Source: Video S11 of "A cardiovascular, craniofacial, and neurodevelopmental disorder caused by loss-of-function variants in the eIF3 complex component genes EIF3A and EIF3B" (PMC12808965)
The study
The authors collected people with variants in EIF3A or EIF3B, which encode core subunits of the translation initiation complex eIF3, and made CRISPR-Cas9 zebrafish mutants in the orthologous genes eif3s10 and eif3ba to test what these genes do in development.

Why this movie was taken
It is one of three example recordings of homozygous eif3ba mutants (eif3ba−/−), to compare with wild-type siblings. A live embryo's heart is filmed at 3 days post-fertilization (72 h). The signal is probably the myl7:EGFP heart reporter, the line named in the methods; the colours are a false-colour intensity scale (dark purple low, yellow high). The PyHeart4Fish software draws and labels the boxes: ventricle in cyan, atrium in red, each with a measured area in µm². Single panel; 25 frames per second, 40 ms exposure, printed clock 0.04 to 19.96 s. Scale bar 50 µm.

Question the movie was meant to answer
What do the two heart chambers look like in this embryo, and how does each one move over time?

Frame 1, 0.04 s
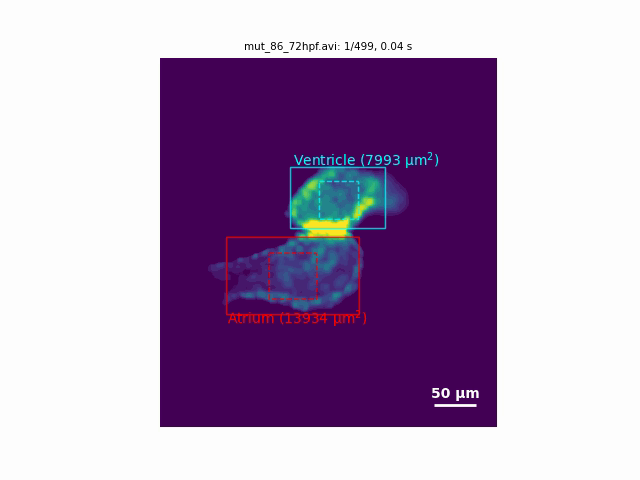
The embryo's heart is a two-chambered pump whose muscle cells are probably made visible by EGFP driven by the cardiomyocyte promoter myl7. Blood enters the thin-walled atrium from the sinus venosus, crosses the atrioventricular canal into the thicker ventricle and leaves through the outflow tract. In zebrafish generally, pacemaker cells at the venous pole start each beat, conduction slows at the canal, and the ventricle contracts just after the atrium. This embryo lacks functional eif3ba, a core subunit of the complex that helps load ribosomes onto mRNA, so the recording tests whether a heart built with impaired translation initiation beats normally in both chambers.

At this instant the atrium is wide, probably filled, and narrows toward its inflow end. Its weak, patchy signal fits a thin muscle wall. The ventricle is smaller and brighter, with a thicker rim of muscle around a dimmer lumen, and it tapers into a faint outflow tract. The brightest band marks the canal, where muscle is probably constricted or overlapping along the line of sight. The chambers lie nearly end to end, which could reflect incomplete looping or just viewing angle. The printed areas seem to be those of the boxes, so they overstate chamber size. One frame cannot reveal the beat phase or whether either chamber contracts.

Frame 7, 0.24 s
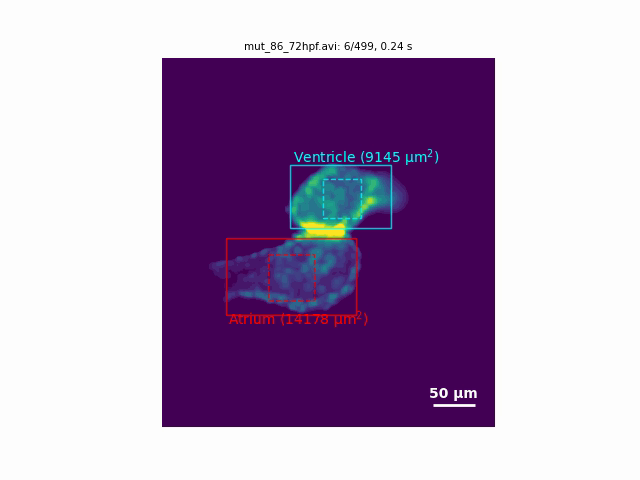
The ventricle is probably relaxing and beginning to refill, while the atrium stays wide and almost still. Ventricular muscle changes little for the first 0.12 s or so, then the chamber enlarges mainly in the last 0.08 s: its far wall moves slightly outward, and the bright rim grows dimmer and less compact, as expected when shortened muscle lengthens and its wall thins. The box area rises from 7993 to 9145 µm², but part of that comes from the box extending toward the outflow tract, so true expansion is probably smaller.

The atrium shows no clear squeeze; its area varies by about 2%, no more than tracking noise. The early ventricular enlargement therefore probably reflects muscle recoil with passive inflow rather than an atrial push, although blood itself is unlabelled. In wild-type larvae of this age, 0.2 s is roughly half a beat, so the atrium could simply be between contractions. A weak or silent atrium remains possible but unproven.

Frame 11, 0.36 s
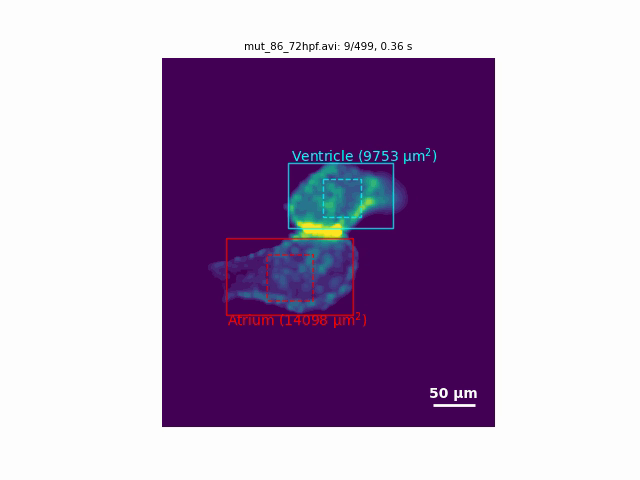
The ventricle is still relaxing, but its filling is tapering off. Its box area rises from 9145 to 9753 µm², with about two-thirds of the gain in the first 0.04 s and progressively smaller steps after that. The wall opposite the outflow tract and the wall farthest from the atrium both move outward by only a few micrometres. This decay fits elastic recoil of the muscle running down as the pressures in the two chambers even out, probably leaving the ventricle in a pause before the next atrial push.

The atrium still shows no squeeze: its area falls by less than 1%. Its wall beside the canal moves slightly inward, but the canal shifts the same way, so the expanding ventricle may simply be tugging on it. Neither chamber has clearly contracted since the recording began, about 0.3 s ago, which is most of a typical wild-type beat at this age. This hints at a slow rhythm, though temperature also sets heart rate and no full cycle has been seen yet.

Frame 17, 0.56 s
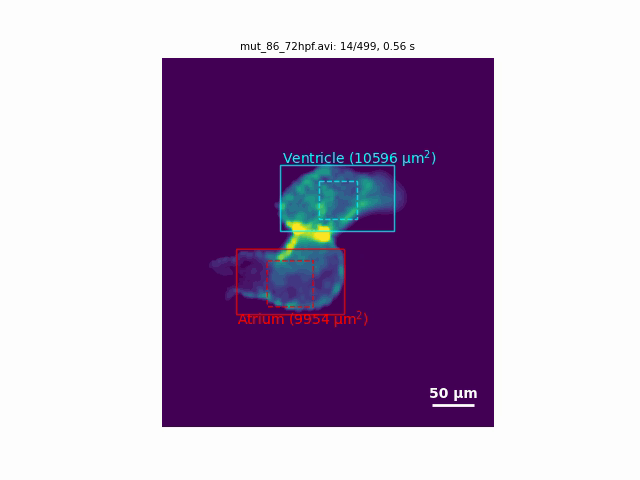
The atrium is now contracting and probably pushing blood through the canal into the still-relaxed ventricle, which rules out a silent atrium. After a brief stillness, the contraction starts at the inflow end: the narrow venous tip draws in at about 0.44 s, the inflow taper at 0.48 s and the part nearer the body at 0.52 s, a constriction that travels toward the canal in under 0.1 s. That order fits a pacemaker at the venous pole, where zebrafish contraction is known to begin (PMC3473062). The wall beside the canal on the inflow side then becomes a bright, steep edge, probably because it has folded to lie edge-on and its cells have shortened. The atrium pulls away from the ventricle, exposing a short neck. Its box area falls from 14098 to 9954 µm², but the sharp drop at 0.52 s is exaggerated because the box no longer covers much of the inflow end.

The ventricle enlarges from 9753 to 10596 µm² and its rim dims as its wall stretches, consistent with atrial filling. Activation therefore appears to have started in the atrium, while the ventricle has not yet contracted. More than 0.5 s without a new ventricular beat strengthens the case for a slow rhythm.

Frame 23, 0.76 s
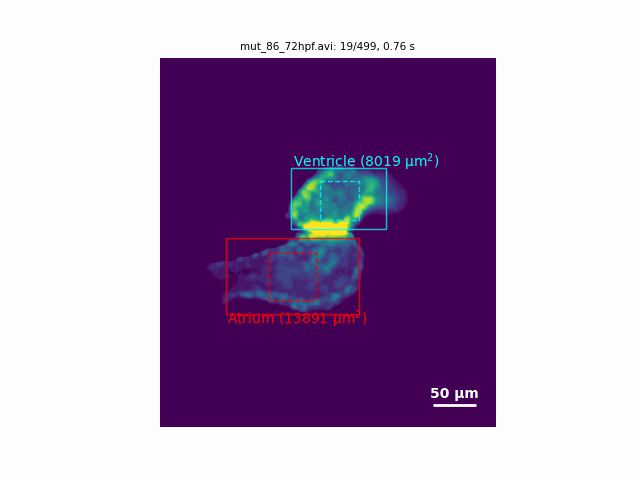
The atrial contraction has been followed by a ventricular beat, so activation crosses the canal and this beat conducts from atrium to ventricle. The ventricle begins to shorten by 0.60 s, about 0.16 s after the inflow tip moved and 0.12 s after the atrial body began to narrow, and contracts mostly in the next 0.04 s. Its wall opposite the outflow tract moves inward by roughly 13 µm and its rim brightens as muscle shortens and thickens. Box area falls from 10596 to about 7950 µm², partly because the box retreats from the outflow end. The ventricle then stays contracted to 0.76 s, probably ejecting blood.

The atrium relaxes and refills meanwhile: its folded edge and the exposed neck disappear, and its wall rounds outward.

The ventricle now resembles its state at the start, which was therefore probably late contraction. It began relaxing near 0.16 s then and has not clearly done so yet now, implying a cycle longer than about 0.6 s, or under 100 beats per minute: slow for typical wild-type larvae.

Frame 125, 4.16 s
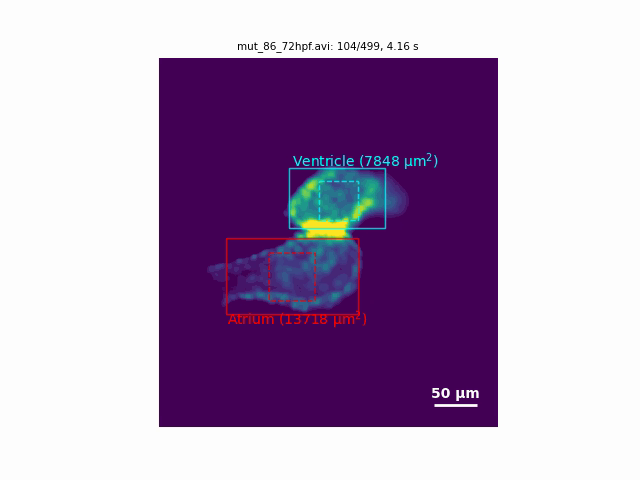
The heart repeats the same beat several seconds later, so its pacemaker and conduction through the canal are stable but slow. In the latest cycle the ventricle stays contracted until about 3.64 s, relaxes gradually, and is near its widest when the atrium draws in at about 3.96 s. By 4.08 s the ventricle has shortened abruptly while the atrium already rounds out again. One beat takes about 0.7 s, and five such periods also fit the spacing from the first atrial contraction, giving roughly 86 beats per minute, against about 120–180 usually reported in wild-type larvae. That narrows the earlier upper limit of 100.

Contractile strength shows no sign of fading: ventricular box area again swings between about 10400 and 7850 µm². Much of the enlargement precedes visible atrial narrowing, which supports recoil-driven early filling, with the atrium topping it up. The long pause therefore probably lies in pacemaker firing rather than failed conduction, although developmental delay, temperature or anaesthetic could also slow it.

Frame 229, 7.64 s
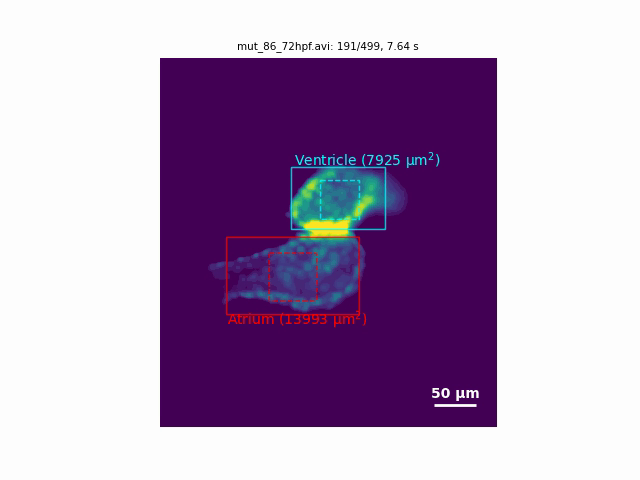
The heart still beats with the atrium first and the ventricle following, but one interval is much longer than the rest, so the rhythm is slow and uneven. The atrium is narrowest at 4.80, 5.48 and 6.20 s, ordinary intervals of 0.68–0.80 s, and the ventricle shortens within about 0.1 s each time. The next atrial contraction does not peak until 7.44 s, 1.24 s after the last.

The ventricle begins relaxing at about 6.5 s and levels off, and from 6.8 to about 7.28 s both chambers sit relaxed, with the ventricle's box area holding near 9600–9840 µm². The inflow tip then draws in first, the atrium narrows fully by 7.44 s as the ventricle widens to 10444 µm², and the ventricle has contracted by 7.52 s. The ventricle thus waits about 1 s from onset of relaxation to contraction, against roughly 0.4 s in earlier cycles.

Neither the atrial body nor its inflow end squeezes during the wait, so this is not a beat blocked at the canal. The pacemaker probably fired late, or its impulse failed to reach the atrial muscle. The steady 0.7 s period therefore does not hold for every cycle.

Pumping itself looks unchanged. Contracted ventricular area matches 4.16 s within 1%, and the atrium refills to about the same size.

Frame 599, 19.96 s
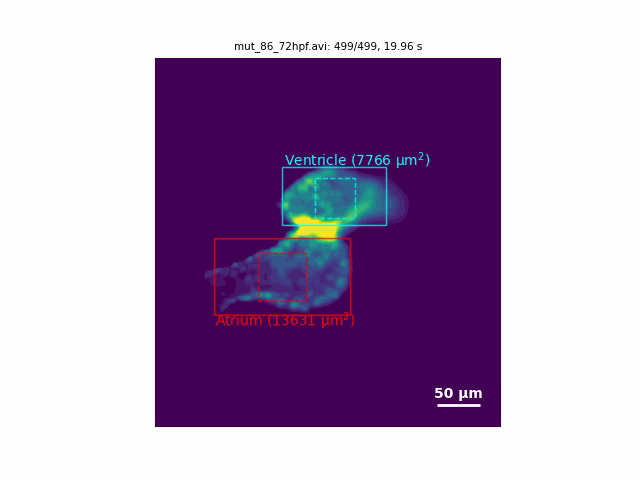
The heart paused once more but ends the recording in order at its ordinary slow rate, so it is interrupted rather than progressively slowing. From 8.20 s atrial contractions recur every 0.64–0.80 s except between 11.96 and 13.28 s, a gap of 1.32 s. During it the ventricle fills to about 9600–9700 µm² and stops, while atrium and inflow end stay relaxed, so again no beat was blocked at the canal. The last atrial contractions, near 19.20 and 19.88 s, are about 0.68 s apart, or roughly 88 beats per minute.

About three-quarters of the ventricle's final box gain precedes the atrial squeeze, quickest just after 19.52 s, again favouring early filling by muscle recoil. The ventricle shortens by 19.96 s as the atrium rounds out, so conduction and contraction in both chambers persist.

Slow, interrupted pacemaking is one abnormality, but probably not the only one. A wild-type heart filmed the same way beats regularly at about 144 per minute, and its ventricle's box area swings from roughly 17000 to 8900 µm², nearly half. Here the filled ventricle reaches only about 10200 µm² and loses about a quarter, despite longer filling time, which suggests a small, weakly emptying chamber. Impaired translation could limit pacemaker channels or muscle growth, or delay development; this movie tests none of these. The near end-to-end chambers say little about looping, because that wild-type heart looks similar in this view.

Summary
The heart works as a two-stage pump. Each contraction starts at the inflow end, travels through the atrium toward the canal in under 0.1 s, crosses the canal, and the ventricle shortens about 0.1 s after the atrial body. EGFP in the cardiomyocytes, probably driven by myl7, shows the sequence clearly first at 0.44–0.60 s. The ventricle stays contracted to about 0.76 s while the atrium refills, then relaxes, filling mostly before the next atrial squeeze.

The atrium contracts 26 times, with ordinary intervals of 0.64–0.80 s, averaging 0.73 s. Two pauses interrupt them: 1.24 s from 6.20 to 7.44 s, and 1.32 s from 11.96 to 13.28 s. The ordinary rate is roughly 82 beats per minute, or 78 with the pauses included. A wild-type embryo filmed the same way beats regularly at about 144 per minute, and 171 is reported at 72 h in another study (PMC13262856). The heart does not slow progressively: the last beats are again about 0.7 s apart. Slow, occasionally interrupted pacemaking is likely, but its link to eif3ba is untested here, and temperature or anaesthetic could contribute.

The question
The movie answers this clearly for motion and partly for form. The atrium is wide, thin-walled and tapered toward its inflow end. The ventricle is smaller and thicker-walled, joined to it by a narrow, bright canal (0.04 and 0.36 s). The atrium draws in briefly (0.44–0.56 s), inflow end first, and rounds out again by 0.76 s. The ventricle shortens abruptly, holds and relaxes gradually, its box area swinging by about a quarter, from roughly 10,500 to 7,800 µm². In the wild-type recording the swing is nearly half, from roughly 17,000 to 8,900 µm². So this ventricle probably fills to a smaller size and empties less at each beat. The same cycle recurs near 4, 7.5 and 19.9 s.

True chamber size and looping stay uncertain, because the boxes only approximate the chambers and the view is a single projection. One mutant against one wild-type recording cannot establish a mutant effect.

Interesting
1. Both pauses last about 1.7–1.8 ordinary intervals, and neither the atrium nor its inflow end squeezes during them. A block at the canal is therefore ruled out as far as movement can show. The pacemaker may have fired late, or its impulse may have failed to leave the pacemaker region. Zebrafish lacking the pacemaker factor isl1 also beat slowly and irregularly, often with pauses of both chambers lasting many seconds (PMC3473062). I am confident of the pauses, but not of their cause. Voltage or calcium imaging of pacemaker and atrium, with longer recordings of siblings at controlled temperature and anaesthetic, would separate these.

2. The ventricle reaches a plateau near 9,600–9,800 µm² during both pauses, and its widest box area afterwards (10,444 and about 10,100 µm²) is no larger than in ordinary beats. Early filling saturates, so waiting adds little, and the atrial squeeze supplies the last part. I am moderately sure; tracking labelled blood cells with 3D volumes would test it.

3. Slow rhythm and weak emptying may be separate defects. Zebrafish lacking DLST beat at a similar 81 per minute at 72 h with normal ventricular shortening (PMC4335124), so a slow pacemaker alone need not reduce the ventricle's swing. Confidence is low with one embryo. Pacing the atrium at wild-type rate, and rescue with eif3ba mRNA, would test this. The nearly end-to-end chambers are weak evidence for incomplete looping, since the wild-type heart looks similar from this angle.

